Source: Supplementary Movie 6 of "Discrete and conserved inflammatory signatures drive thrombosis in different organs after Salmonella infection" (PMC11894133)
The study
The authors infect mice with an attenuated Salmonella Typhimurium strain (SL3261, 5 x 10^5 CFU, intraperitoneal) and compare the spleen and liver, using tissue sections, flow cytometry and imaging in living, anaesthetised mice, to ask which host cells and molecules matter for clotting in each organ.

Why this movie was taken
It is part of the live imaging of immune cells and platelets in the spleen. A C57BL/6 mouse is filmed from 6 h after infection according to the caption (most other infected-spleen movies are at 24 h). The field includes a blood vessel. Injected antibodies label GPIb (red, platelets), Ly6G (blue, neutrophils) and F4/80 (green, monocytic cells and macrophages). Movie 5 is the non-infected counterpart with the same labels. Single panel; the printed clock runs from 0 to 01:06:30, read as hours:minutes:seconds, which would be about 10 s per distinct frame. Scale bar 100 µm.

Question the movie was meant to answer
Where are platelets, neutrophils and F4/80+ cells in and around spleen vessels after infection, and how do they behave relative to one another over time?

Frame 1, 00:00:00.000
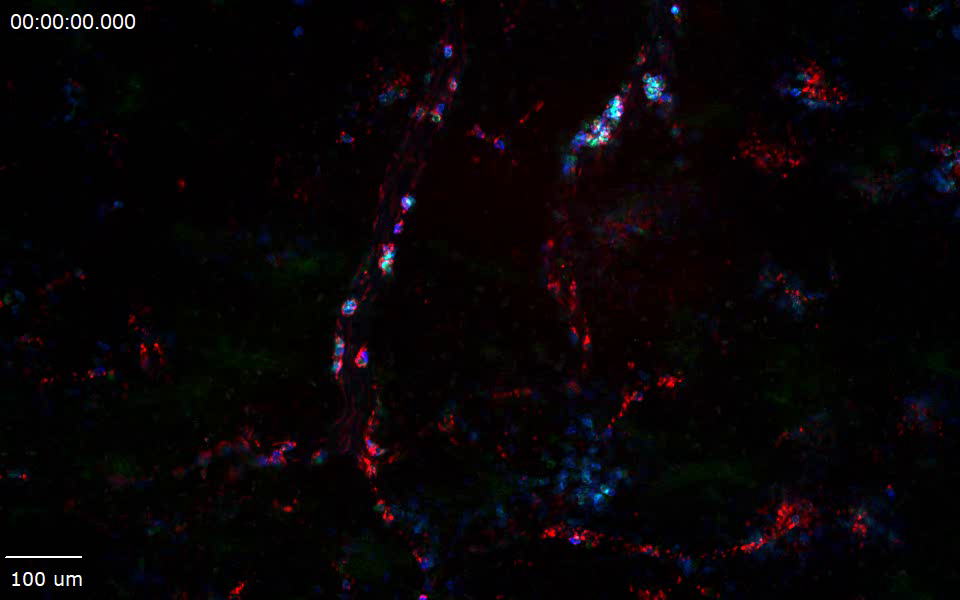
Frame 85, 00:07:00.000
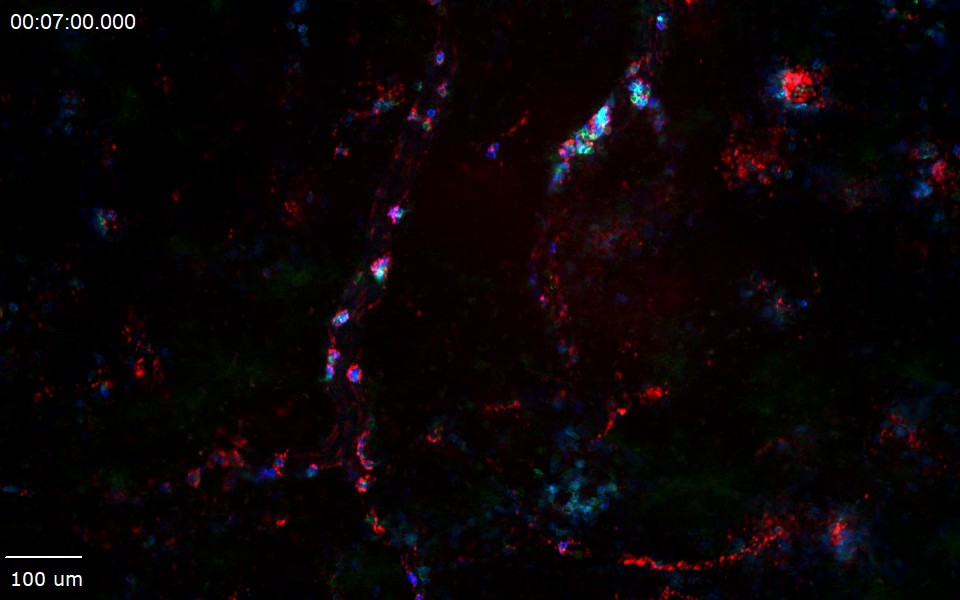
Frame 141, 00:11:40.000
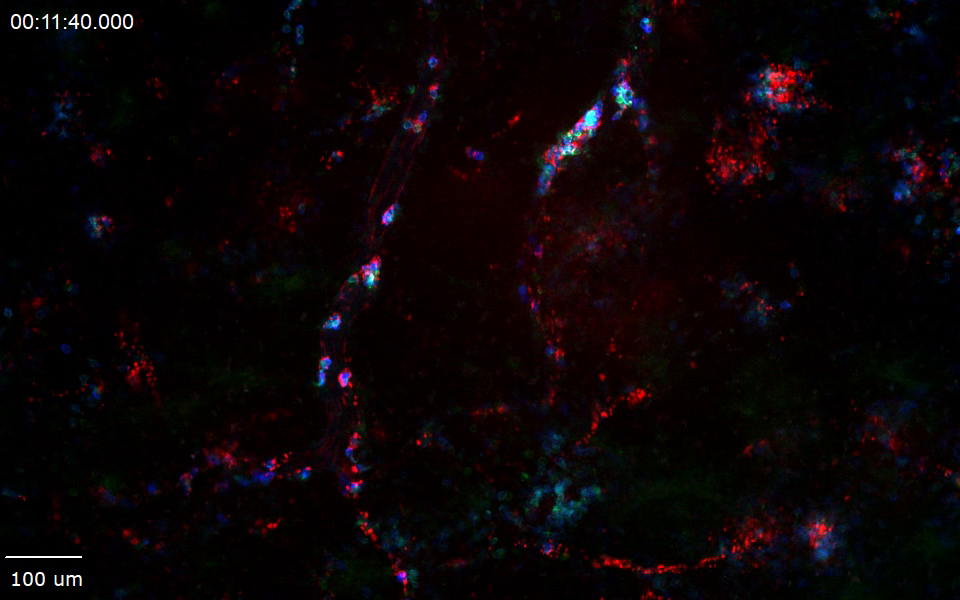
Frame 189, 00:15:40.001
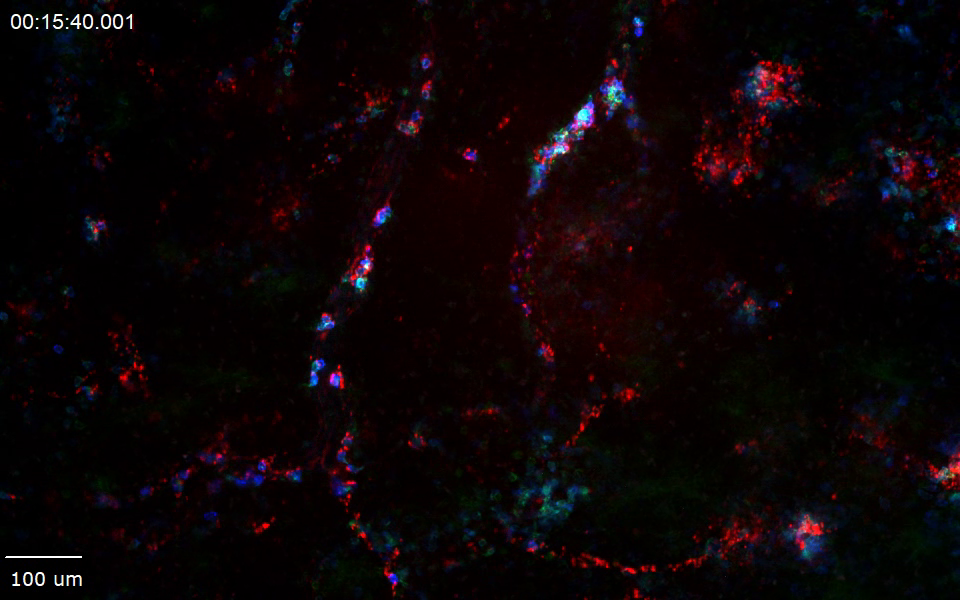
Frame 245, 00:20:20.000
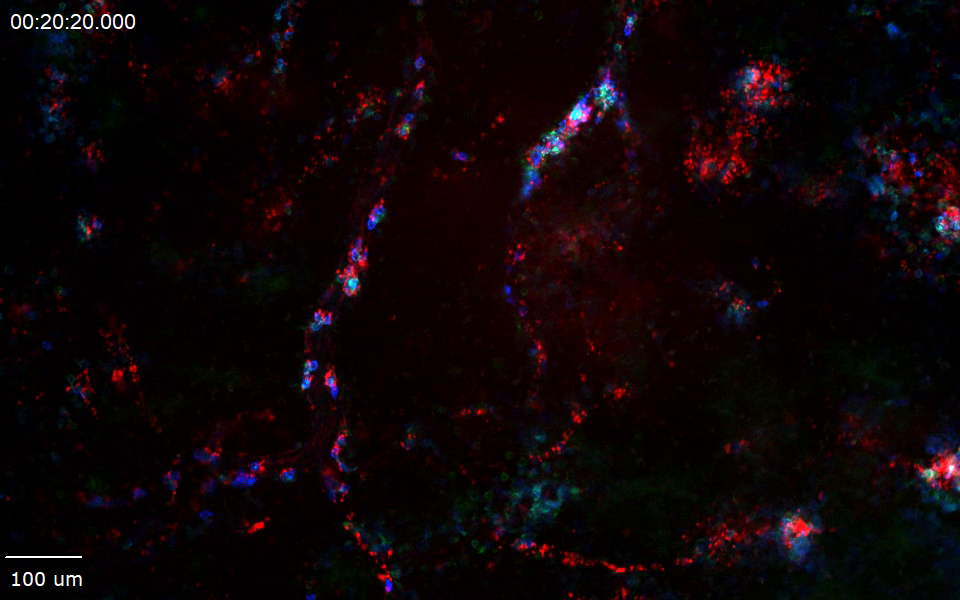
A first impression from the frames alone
Neutrophil adhesion outlasts platelet contact. Seen: Ly6G+ groups keep their order and spacing for 66 min. The share of their area covered by GPIb falls from nearly 60% to about 10% (notes), while GPIb signal outside the vessel rises, so global loss of label is an unlikely cause. Known: platelets can support neutrophil adhesion through P-selectin and integrin contacts. Inference: platelets may help at first and then be shed, leaving adhesion held by neutrophil integrins alone. Alternatives are a focal change, passing platelets counted as contact, or local shedding or masking of GPIb from platelets that stay bound. The last would be interesting, because activated platelets can shed GPIb.

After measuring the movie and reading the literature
Vessel-wall neutrophils stay as platelet signal fades
In one infected mouse spleen, all eight groups of neutrophils checked on two blood vessel walls stayed for an hour while most of the platelet signal covering them disappeared, although red spots in nearby tissue did not fade; whether platelets left or partly lost their label is not settled.

At the start of this movie neutrophils sit in groups on a spleen vessel wall, coated with platelet label. An hour later the groups are still there, almost bare. The loss is seen in 8 of 8 groups counted, seven in the long vessel and one large cluster in a second vessel. In the long vessel GPIb cover falls from 60% to 13% while Ly6G brightness stays level; two other cut-offs and a 20-frame median image agree. The course is uneven: some groups gain platelets before losing them.

Does the label fade, or do platelets go? Red spots in the tissue, followed minute by minute, do not fade (737 tracks end at 1.01 of their start), so bleaching is unlikely. On neutrophils, 85 tracks of at least 10 min end at 0.96, and the number of stationary spots halves in both vessels, while it stays level on vessel area without neutrophils. This favours turnover with too little replacement.

Other measurements pull the other way. The remaining spots are half as bright. Nine of 15 spots followed for 25 min or more dim, and F4/80 on the same cells halves. Coats breaking up into single platelets could explain the dimmer spots, but so could local loss or uptake of GPIb. Surrounding tissue changes shape, although vessel width is kept where it could be measured. Lumen platelets do not dim, but their count dips midway and background-corrected signal falls, so supply may have changed. Flow seems to slow after about 45 min, when about half the loss had already happened.

Seen, then: neutrophil groups stay and GPIb cover falls. Inferred: platelets leave. Untested: why, and whether platelets helped adhesion first or integrins hold the cells later. Contact at the end is still about five times the lumen level, so 'integrins alone' goes beyond the data.

The movie shows one mouse. None of four other movies shows the decline, but none matches it: the non-infected one shows red pulp, and the CD49b ones last about 11 min at most. The first reader's control, rising GPIb outside vessels, also occurs without infection.

The paper describes interacting clusters without kinetics; Figs 2 and 8, its intravital figures, plot no platelet cover. Platelet capture of neutrophils is known. What may be new is the hour-long loss of cover in spleen vessels. A second platelet marker in z-stacks would decide it.

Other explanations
1. Local dimming, shedding, masking or uptake of GPIb on platelets that stay (about 20% as main cause; a part is likely). For: median spot brightness on neutrophils halves; 9 of 15 spots followed for at least 25 min dim below 0.8; F4/80 on the same cells halves. Against: spot number also halves; 85 tracks of at least 10 min end at 0.96. Emfret X649 is, from memory, anti-GPIb-beta, while the chain known to be shed is GPIb-alpha (abstracts).
2. Focal or tissue shift (about 10%). For: surrounding tissue changes plane or shape (upper-left Ly6G pattern correlation falls to about 0.4); spots on vessel area without neutrophils also dim, 60 to 44. Against: vessel width, overall Ly6G brightness and area are kept, two vessels agree.
3. Bleaching (about 5%). Against: thousands of linked tissue spots under the same illumination do not fade. A small strict set of 4 tissue tracks outside the vessels had a median of 0.68, but 737 tracks gave 1.01.
4. Fewer platelets delivered, or slower flow, as the cause of the loss (open, not exclusive). Lumen spots dip to 61% of the start at 33 min; streaks become dots after about 45 min, consistent with slower flow. The later rise in lumen counts may itself come from dots being easier to detect.
5. Passing platelets counted as contact: rejected (median image falls as much).
6. Dilution by newcomers: partial, since absolute covered area falls in 8 of 8 groups.

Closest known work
Nearest opened: PMC4859536 (passages). Platelets adhere early in inflamed venules and capture neutrophils through CD40-CD40L (abstract), with P-selectin/PSGL-1 signalling; the role of platelets that only transiently contact adherent leukocytes is left open. Same: platelets on adherent neutrophils early in inflammation. Different and left as possibly new: spleen vessels after Salmonella, with cover measured falling over an hour while neutrophil groups stay. PMC12867151 (opened, passages): platelets needed for stable neutrophil adhesion to immune complexes, via P-selectin/PSGL-1; joint and microfluidics, no loss of cover described in the passages read. PMC8089477 (abstract opening only): neutrophils in lung and spleen after E. coli. PMC3176312 (abstract opening only): CD49b intravital platelet imaging. Not opened leads, cited in PMC4859536: Sreeramkumar 2014 (neutrophils scan for activated platelets) and Slaba 2015 (platelet-neutrophil response in liver injury).

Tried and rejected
Bleaching as main cause. Passing platelets as contact. Blue-to-red spill (red on Ly6G >200 falls 93 to 33). Focus moving off the vessel: not supported at rows 268-300; width at two other levels failed because nearby structures entered the profile. My first claim that lumen platelets become more numerous is withdrawn as a supply control: background-corrected lumen red falls, counts dip midway, and dots may be easier to count. The raw lumen mean rise (13.0 to 15.6) is background, since dark tissue rises 7.3 to 13.1. First spot tracking jumped between neighbours and was replaced by a check. Tissue GPIb rise as proof of platelet relocation: rejected, Movie 5 shows it too. First registration script failed.

